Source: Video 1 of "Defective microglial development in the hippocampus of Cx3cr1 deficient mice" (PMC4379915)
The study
The authors compare microglia in acute hippocampal slices from Cx3cr1+/GFP mice and from Cx3cr1GFP/GFP mice, which lack the fractalkine receptor, over the first postnatal weeks. They examine cell shape, potassium currents and responses to ATP.

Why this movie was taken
It is one of two movies accompanying the tracking of single microglial processes. Microglia express GFP; the colours appear to be a pseudocolour scale of GFP intensity (blue low, red high; inferred, no scale is given). A glass pipette with 3 mM Mg-ATP is placed in the stratum radiatum, in the centre of the field, and gives one 100 ms puff. Widefield fluorescence, 40x objective, room temperature; the methods give one image every 10 s for 50 min. The number printed in the frame is a frame count, not a clock. The time of the puff and the scale are not marked. The file does not state the genotype; from the order in the text it is probably the Cx3cr1+/GFP control, postnatal week 2.

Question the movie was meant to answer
Do microglial processes or cell bodies change position or shape after local ATP application, and if so how fast and in what direction?

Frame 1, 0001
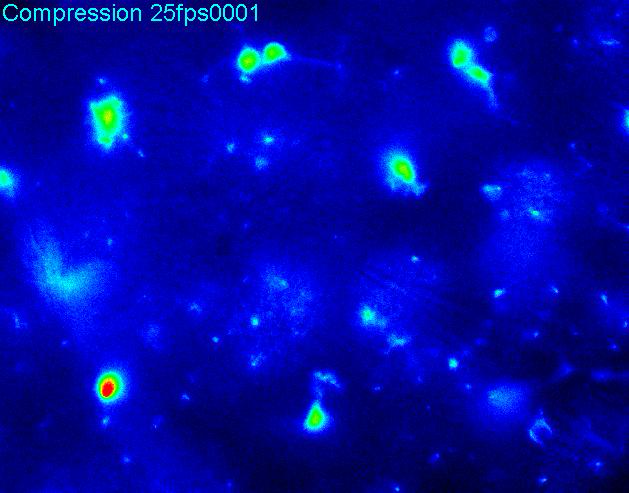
The microglia here are the resident immune cells of the young hippocampus, made visible by GFP expressed from the Cx3cr1 locus. Each has a cell body and thin processes that, in other work, constantly extend and retract to sample the tissue around synapses. Damaged cells leak ATP, and in mature microglia the receptor P2Y12 senses it and steers actin-driven process growth toward the source, usually while the cell body stays put. A brief ATP puff in the stratum radiatum mimics such a leak and tests whether immature microglia can already detect and follow this signal.

At the start, the cells are spread through the tissue with no convergence on the centre, where the pipette should lie; no cell body sits there, only faint patches and small spots. Most sharp cell bodies carry short, stubby extensions, and a few send out a longer thin process, suggesting modest branching, although widefield imaging misses fine or out-of-focus branches. The scattered spots are probably process tips or segments crossing the focal plane, and the hazy patches cells at other depths. Two pairs of touching bodies could be recent daughters, since microglia proliferate at this age, but chance contact would look the same. One frame cannot show motility or whether the puff has occurred.

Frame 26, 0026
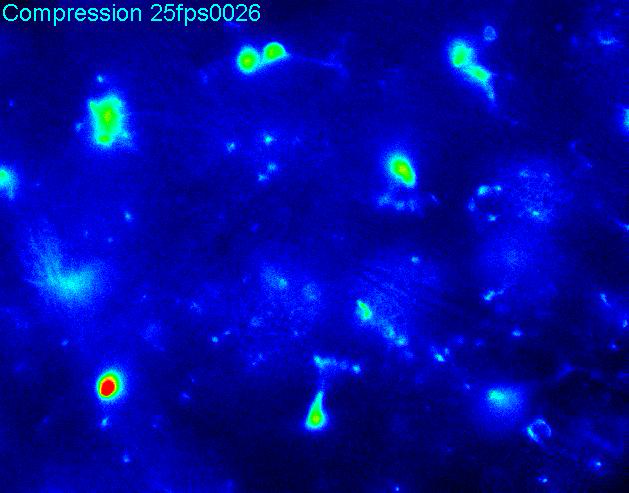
The microglia are now reaching toward the ATP source with their processes while their cell bodies stay in place. Over about four minutes (25 intervals of 10 s), the teardrop-shaped cell below the centre lengthens its stalk, and its terminal branches advance toward the middle and spread sideways. Process tips beneath the cell on the opposite side move inward too, and several separate spots to the right shift toward the centre, one trailing a thin tail. This supports the earlier reading that many spots are process tips.

Because cells on different sides converge, tissue drift is an unlikely explanation, and random surveillance alone fits poorly. The probable cause is P2Y12 sensing ATP or its product ADP, biasing actin assembly toward the source. The advance is gradual and already under way within the first few frames, so the puff probably came at or before the start, leaving no clear baseline. Not every process joins in: a small extension under one of the paired bodies disappears.

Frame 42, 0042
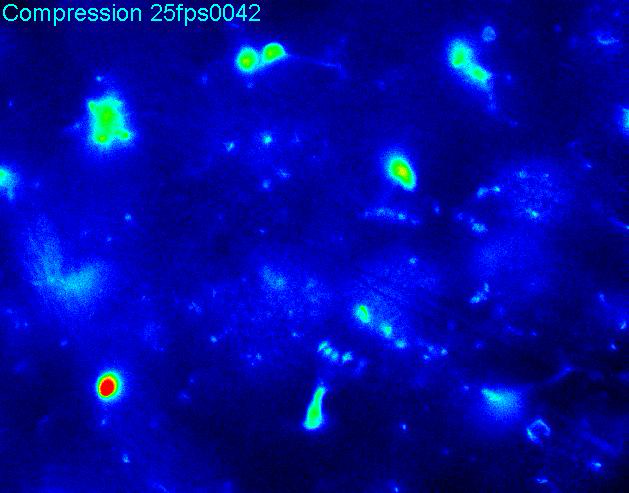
The microglia keep feeding their processes toward the ATP source, about 2.7 minutes on, and the leading ends are now thickening into bulbs. The branches of the teardrop-shaped cell move farther inward and resolve into a row of rounded tips. Tips beneath the cell opposite advance and fan into a broader front, those to the right keep shifting inward, and two small spots on the upper-left side also move toward the middle. Inward movement from a further side strengthens the case for a shared diffusible cue.

The teardrop cell also changes shape: its neck widens and its body dims while its rear edge stays put. Cytoplasm carrying GFP is probably flowing into the main process, although a focus change could contribute. "Bodies stay in place" therefore needs refining, because this one stretches without travelling.

The bright chain of spots nearest the centre barely moves, as do some other spots, so not every structure responds. Steady advance long after a brief puff suggests lingering ATP or ADP, or sustained signalling inside the cells.

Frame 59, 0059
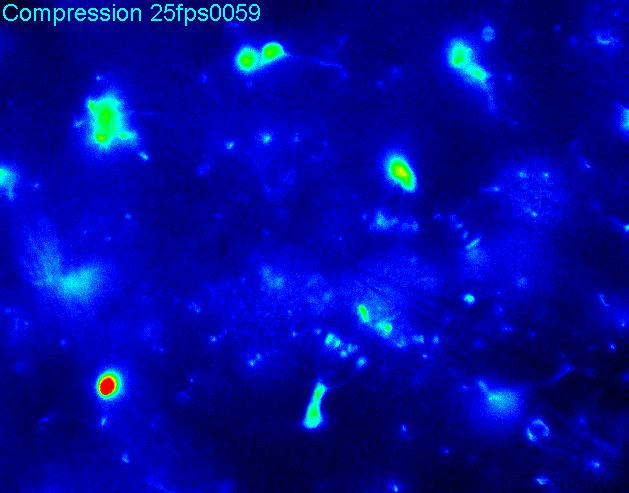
The microglial processes already on their way keep advancing over about 2.8 minutes, and one more cell begins to point toward the source. The hazy cell at lower right builds a small knob on its source-facing side, which lengthens as separate tips between that cell and the centre also move inward. A later start here would fit ATP or ADP taking time to arrive, though individual readiness or a process entering focus could look the same. The far upper-left cell is less convincing: a knob on its flank broadens, but the bright tip beyond it reappears where one already stood at the start, so it has not advanced. It also carries small extensions facing away, so ordinary surveillance probably continues. The two spots on the nearer upper-left side keep moving inward but fade, perhaps as they leave focus.

Closer in, the teardrop cell's tips and those beneath the opposite cell move farther inward. On the right, one irregular ending gathers into a compact bulb as it advances, perhaps as actin-rich branches merge. The teardrop body stays anchored with its widened neck, and the other bodies hold position, so the response remains one of process growth. The bright chain nearest the centre mainly fluctuates in intensity, probably with focus.

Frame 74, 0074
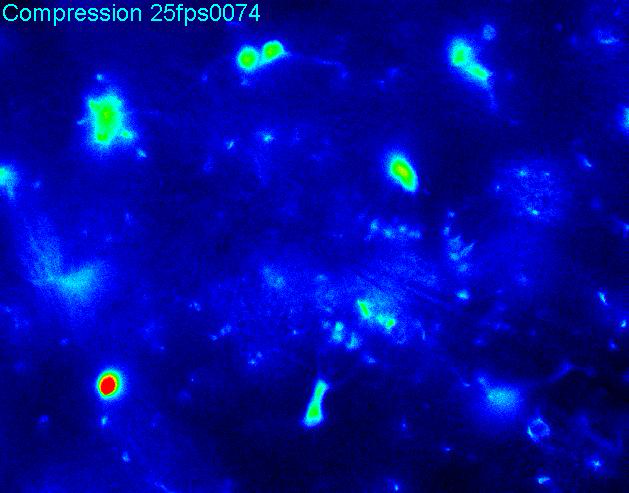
The microglia keep growing toward the source for another 2.5 minutes, and their leading ends are now splitting into several tips, so an arc of small endings from different cells is closing around the centre. Beneath the opposite cell, the hazy front moves inward and resolves into a row of separate tips. On the right, one elongated ending becomes a cluster of several as it advances, probably because actin assembles at multiple points, although tips entering focus would look similar. The compact bulb there creeps inward and dims.

The teardrop cell's two main tip groups also advance, and faint threads link them to its body, supporting the view that these spots are ends of continuous processes. Its outer tip fades, as do small spots beside the central chain, through retraction or loss of focus.

The far upper-left cell's inward tip keeps the same place and brightness, so that cell is not being drawn in. The lower-right cell's knob persists, and a very faint trace of the nearer upper-left spots continues toward the centre, so recruitment is uneven but not confined to the nearest cells. Bodies remain anchored.

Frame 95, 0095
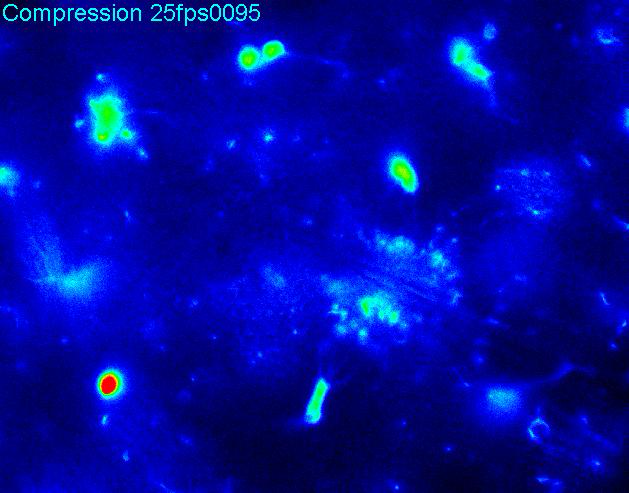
The microglia are closing in on the ATP source: over 3.5 minutes their separate process tips gather into a tighter, nearly continuous ring. The tips beneath the opposite cell advance and crowd into a bright clump, while those on the right move inward and bunch together, nearly joining them. The teardrop cell's tips reach the central chain, which thickens, so that chain is no longer simply static. Crowding may reflect converging paths plus actin-rich swelling of the endings; widefield overlap cannot show whether tips actually touch. In mature tissue, such convergence can wall off an injury.

The teardrop cell's body becomes an even rod with several fine threads fanning from its front, consistent with continued redistribution of cytoplasm into its branches. Its rear stays almost anchored.

The ring centres on faint straight streaks, possibly the pipette, placing the source between the fronts. More distant cells take part too. The hazy lower-right cell's knob leaves the body as a blurred tip that travels onward, so its process is probably extending above or below focus rather than retracting. On the upper-left side the brighter spots hold position, but a fainter one advances steadily toward the ring. The far upper-left cell grows knobs facing away, so not every cell turns inward.

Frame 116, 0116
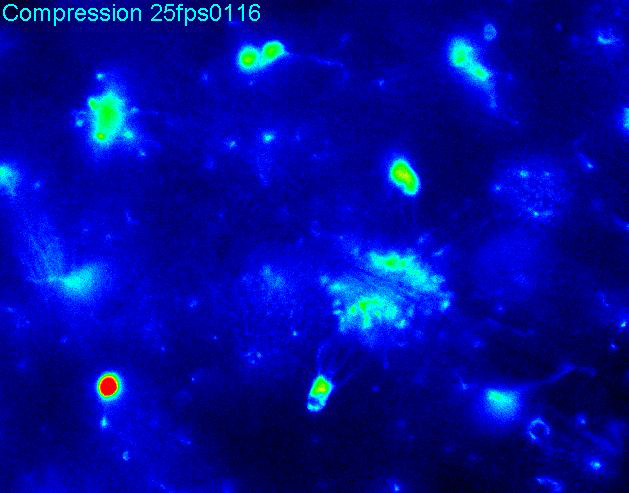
The microglial processes are packing into a closing ring around the ATP source, and the teardrop cell's body is now being reshaped from behind. Over 3.5 minutes, the tips beneath the opposite cell advance, brighten and merge into a nearly continuous band. The teardrop cell's main cluster moves little, but trailing tips crowd into it, so the gap around the faint streaks narrows mainly from the opposite side. Very faint threads beneath the opposite cell fit a link to that band.

The teardrop cell's rear holds for the first half, then draws forward within about a minute and a half, shortening the body by roughly a fifth while its front barely shifts. GFP-rich cytoplasm gathers at the front, where several fine processes emerge, and a dark hollow opens behind it. Rear actomyosin contraction probably pushes material forward; the hollow may be a vacuole, though a tilting or defocused body could mimic some of this. This is shortening, not clear migration.

Other bodies hold position, but distant processes still arrive. The faint tip from the upper-left side keeps closing on the ring, and the blurred tip from the lower-right cell travels on before it is lost against a stationary spot. The source therefore draws processes from beyond the nearest cells, though few of them.

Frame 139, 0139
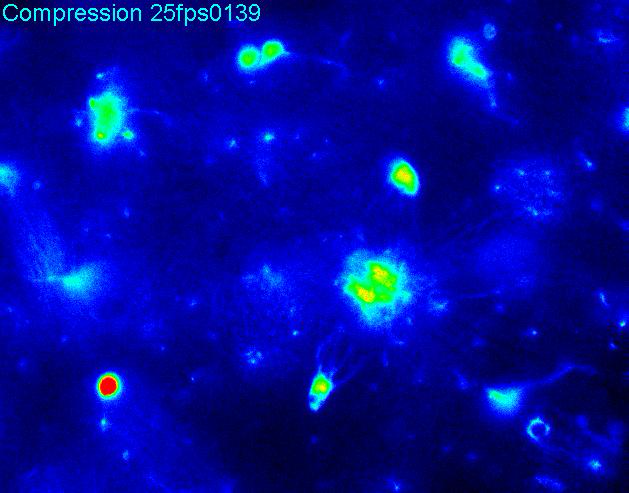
The microglia are closing the ring: over 3.8 minutes their process endings converge into one compact, brighter cluster around the ATP source. The opposite cell's band keeps advancing, but the teardrop cell's cluster now moves inward too, so the gap closes from both sides, leaving only a narrow dim seam. Endings on the right sweep in as well, with one straggler behind.

The cluster's outer edge contracts along with its inner edge, so whole swollen endings are probably being carried forward rather than just sprouting new tips. Thin threads still trail back to the teardrop body, and others are faintly visible running out to the right, suggesting that cells there contribute. The brightening probably reflects GFP-filled endings packing into a smaller volume, not new GFP synthesis.

The teardrop cell's rear narrows and its hollow shrinks while its front holds, making a lasting vacuole less likely. Other bodies stay put. The far upper-left cell's thin inward process becomes clearer, but reaches nowhere near the source.

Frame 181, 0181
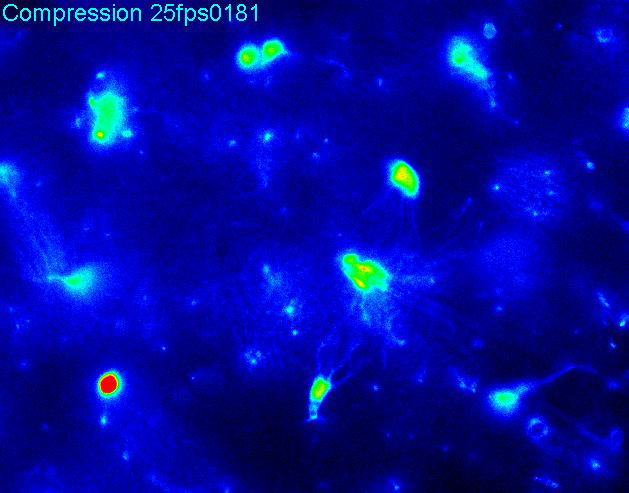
The microglial endings finish converging, then the packed mass elongates and starts to shift. Over about two minutes the seam narrows and the endings pack into one compact mass, its brightest state so far. It holds for roughly another minute, then pushes a thin projection out on its upper-left side, which thickens into a bulb as the mass stretches toward it and dims.

The cluster's total footprint keeps shrinking throughout, so this is a directed change of shape rather than a dispersal. The leading endings probably find a source slightly farther along, perhaps ATP leaking from the pipette tip, or they slide along the glass. The dimming means GFP-filled endings are spreading thinner, withdrawing or moving out of focus. Threads still fan from the cluster to the teardrop cell, toward the opposite cell and out to the right, strengthening the case that several cells built it.

The teardrop cell's rear now lengthens backward into a thin, gapped tail with a small foot, so its earlier shortening was not a steady forward pull. The lower-right cell's long process, facing away, comes into view through growth or focus. Other bodies stay put, and the far upper-left cell's inward process fades.

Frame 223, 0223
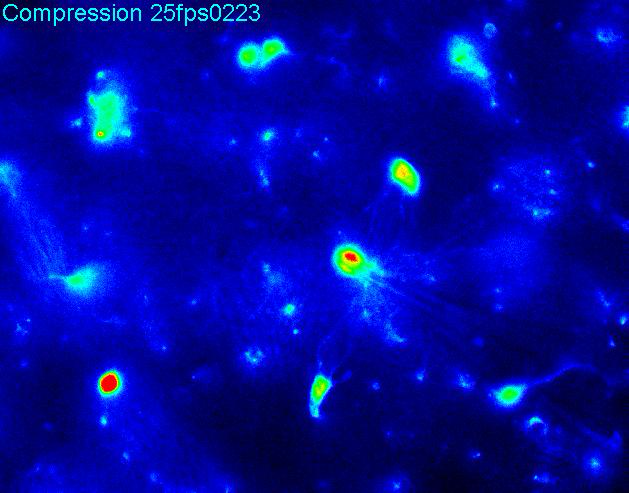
The microglial endings regroup into a tight ball at their leading end. Over about the first four of these seven minutes, the elongated mass moves into the bulb at its upper-left end and rounds up. It then holds almost still while its core regains a brightness like that of the first compact mass, though over a smaller area. The outward projection was probably the leading edge of a collective shift, perhaps toward a small ATP leak at the pipette tip. Actomyosin contraction or adhesion between the endings could also compact them, and focus may add to the brightness. Threads still trail behind the ball toward several cells.

The teardrop cell withdraws its small rear foot and the gapped tail fills in, while fewer threads remain distinct at its front. The lower-right cell becomes more compact and brighter but keeps its process facing away, and the ring beside it opens into a crescent, possibly a remodelling process ending. The far upper-left cell keeps a small, bright GFP-rich spot at its lower edge while the rest of its body stays dimmer, a local rearrangement with no turn toward the source. Other bodies stay put.

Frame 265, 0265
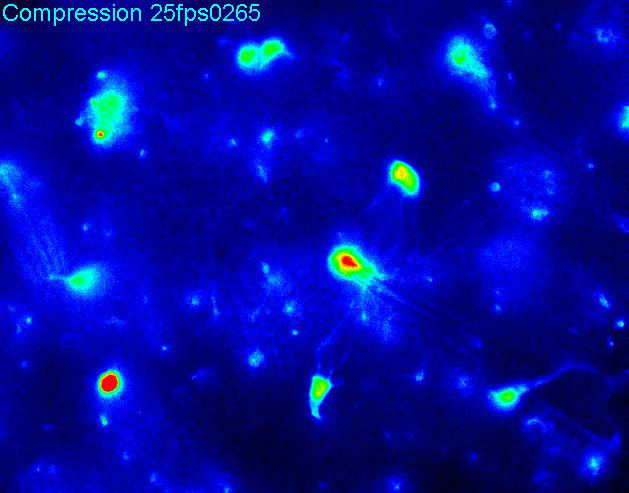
The microglial endings hold their ball at the ATP source for another seven minutes, so convergence has given way to a lasting hold. The ball barely travels, and its core stays bright while its outline stretches back along the trailing threads, becoming more pear-shaped. The haze hanging below it mostly persists: a brighter curved ending at its outer edge disappears around the middle of the interval, but the rest thins only slightly, so a few lagging branches have probably retracted or been drawn in, although loss of focus could contribute. Adhesion between endings or a residual ATP leak could hold the ball in place.

A thread becomes clearer at the opposite cell's source-facing side, and others still reach the teardrop cell, so both probably remain connected. The teardrop cell's front broadens into an angular shape while its rear narrows to a point, without the body travelling. The lower-right cell briefly raises a small point on its source-facing side, then loses it. The far upper-left cell also withdraws short extensions, consistent with local surveillance continuing.

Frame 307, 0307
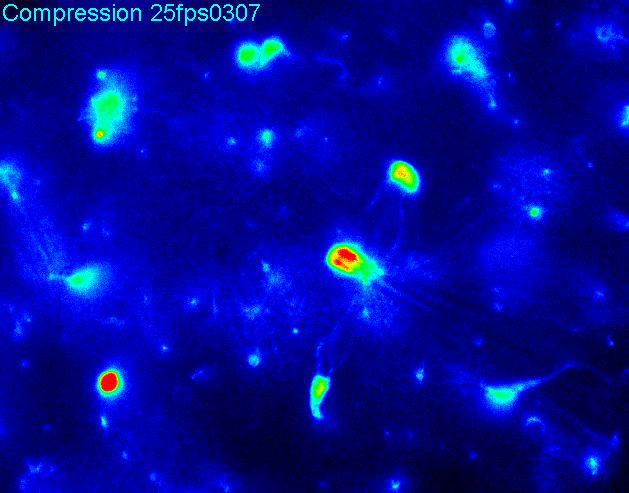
The microglial endings keep their hold on the ATP source for another seven minutes, and the ball keeps consolidating. Its brightest region roughly doubles in area, widening toward the leading end and dividing into two unequal lobes, while the ball itself barely travels. Over the same time the haze hanging below it loses about a third of its signal. Lagging endings are probably being drawn into the ball or retracted, so GFP-filled cytoplasm packs more densely at the source, though a focus change could also brighten the ball and reveal the lobes. The gap between them could be a thinner or GFP-poor spot, perhaps the pipette tip. Threads still run back to the teardrop and opposite cells, so a shared structure is being maintained rather than dismantled.

The lower-right cell flattens and dims, reversing its earlier compaction. From about the middle of the interval its body broadens toward the source and keeps a blunt, source-facing corner, more lasting than the point it raised before. Its long process still faces away, so this is a modest shape change of the body. The teardrop cell's front narrows around two clearer threads without its body travelling, and elsewhere small endings come and go, consistent with continuing surveillance.

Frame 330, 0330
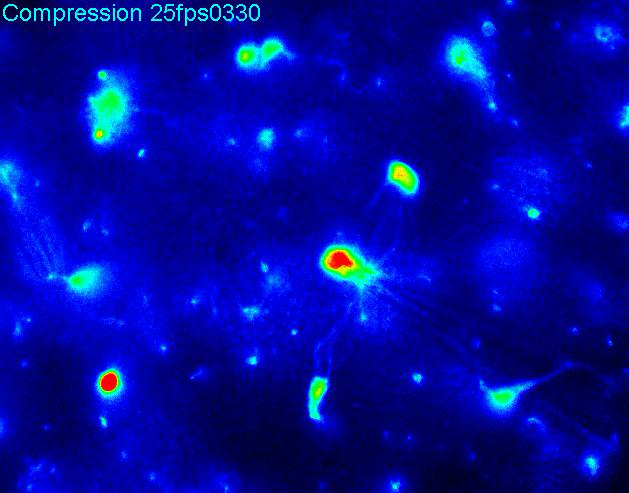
The microglial endings keep their hold on the ATP source for another 3.8 minutes, and the ball becomes more unified. Within the first minute or two its two GFP-rich lobes merge into one core, and the ball creeps slightly farther along its leading end while its trailing threads stay attached. The earlier split was therefore probably a passing gap between endings rather than a fixed obstacle such as the pipette tip, although a focus shift could also hide it.

The lower-right cell brightens a little, and its blunt source-facing corner sharpens into a thin point. A faint, broken thread from the ball still leads toward that corner, much as it did earlier, and this cell's side sent tips inward during the approach. It may therefore have a process in the ball, with tension along it drawing out the corner. Crossing fibres at different depths could look the same, and the gaps leave the connection unproven.

The teardrop cell keeps two clear threads toward the ball without travelling. The far upper-left cell puts out a faint process sideways, consistent with continuing surveillance.

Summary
Microglia carry receptors for extracellular ATP, a damage signal; from other work, P2Y12 probably steers actin-driven growth of their processes toward it. Here, GFP-filled processes from several cells advance on the source from the first minute. By about 10 min (0059) separate tips approach from different sides, and by about 19 min (0116) their swollen endings form a closing ring. The ring fuses into one mass at about 25 min, shortly after 0139. This mass shifts sideways and rounds into a ball by about 37 min (0223). The ball holds until the end at about 55 min (0330), its bright core growing as the haze around it thins, still joined by threads to the teardrop and opposite cells and probably others. Most cell bodies stay in place; the teardrop cell's body is strongly reshaped. The prolonged hold suggests adhesion between endings, sustained signalling or a residual ATP leak, none of which the movie can separate.

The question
Yes: processes move inward from several sides toward the presumed source, starting within the first minute, ringing it by 0116 and fusing soon after 0139. The teardrop and opposite cells' tips advance roughly two to three cell-body lengths in 19 min; if a body is about 10 µm, that is 1 to 2 µm/min, a rough guess without a scale. In hippocampal slices from older mice, processes approached a pipette with 3 mM ATP at 2.7 µm/min, and a pipette without ATP drew no directed movement (PMC6498419). Bodies mostly hold position, but the teardrop cell's GFP-rich part moves toward the source, and its rear draws up quickly before 0116 and then partly extends back. The movie answers direction and timing clearly, but speed and cause only partly: the puff is unmarked, and there is no baseline, vehicle puff or receptor block. The companion movie also shows inward movement, but its broad ring has not fused by its last frame (400); with neither genotype marked, this cannot show the effect of fractalkine receptor loss.

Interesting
1. The endings remain balled together for roughly 30 min after fusing, and the ball shifts by about one cell-body length toward its upper-left end. This could mean adhesion between cells or attraction to a leaking pipette. The persistence is certain, the cause is not. Withdraw the pipette or add apyrase after fusion, and image differently labelled cells confocally.

2. The teardrop cell's body elongates, then its rear draws up within about a minute and a half and GFP concentrates near the front, with a changing tail and a transient hollow. It may supply cytoplasm to its processes or be starting to migrate. Reshaping is clear; nuclear movement is unknown. Track a nuclear label in three dimensions, with and without myosin inhibition.

3. Recruitment is uneven but not limited to the nearest cells. A faint tip from the upper-left side, of unknown parent, reaches the cluster just before 0139, and the lower-right cell sends a tip inward between about 0042 and 0105. The far upper-left cell and the rounded, brightest cell send nothing visible. Distance, maturity or receptor level could explain this. I am moderately confident, since fine or out-of-focus branches may be missed. Move the pipette beside non-responders, then stain for P2Y12 and division markers.

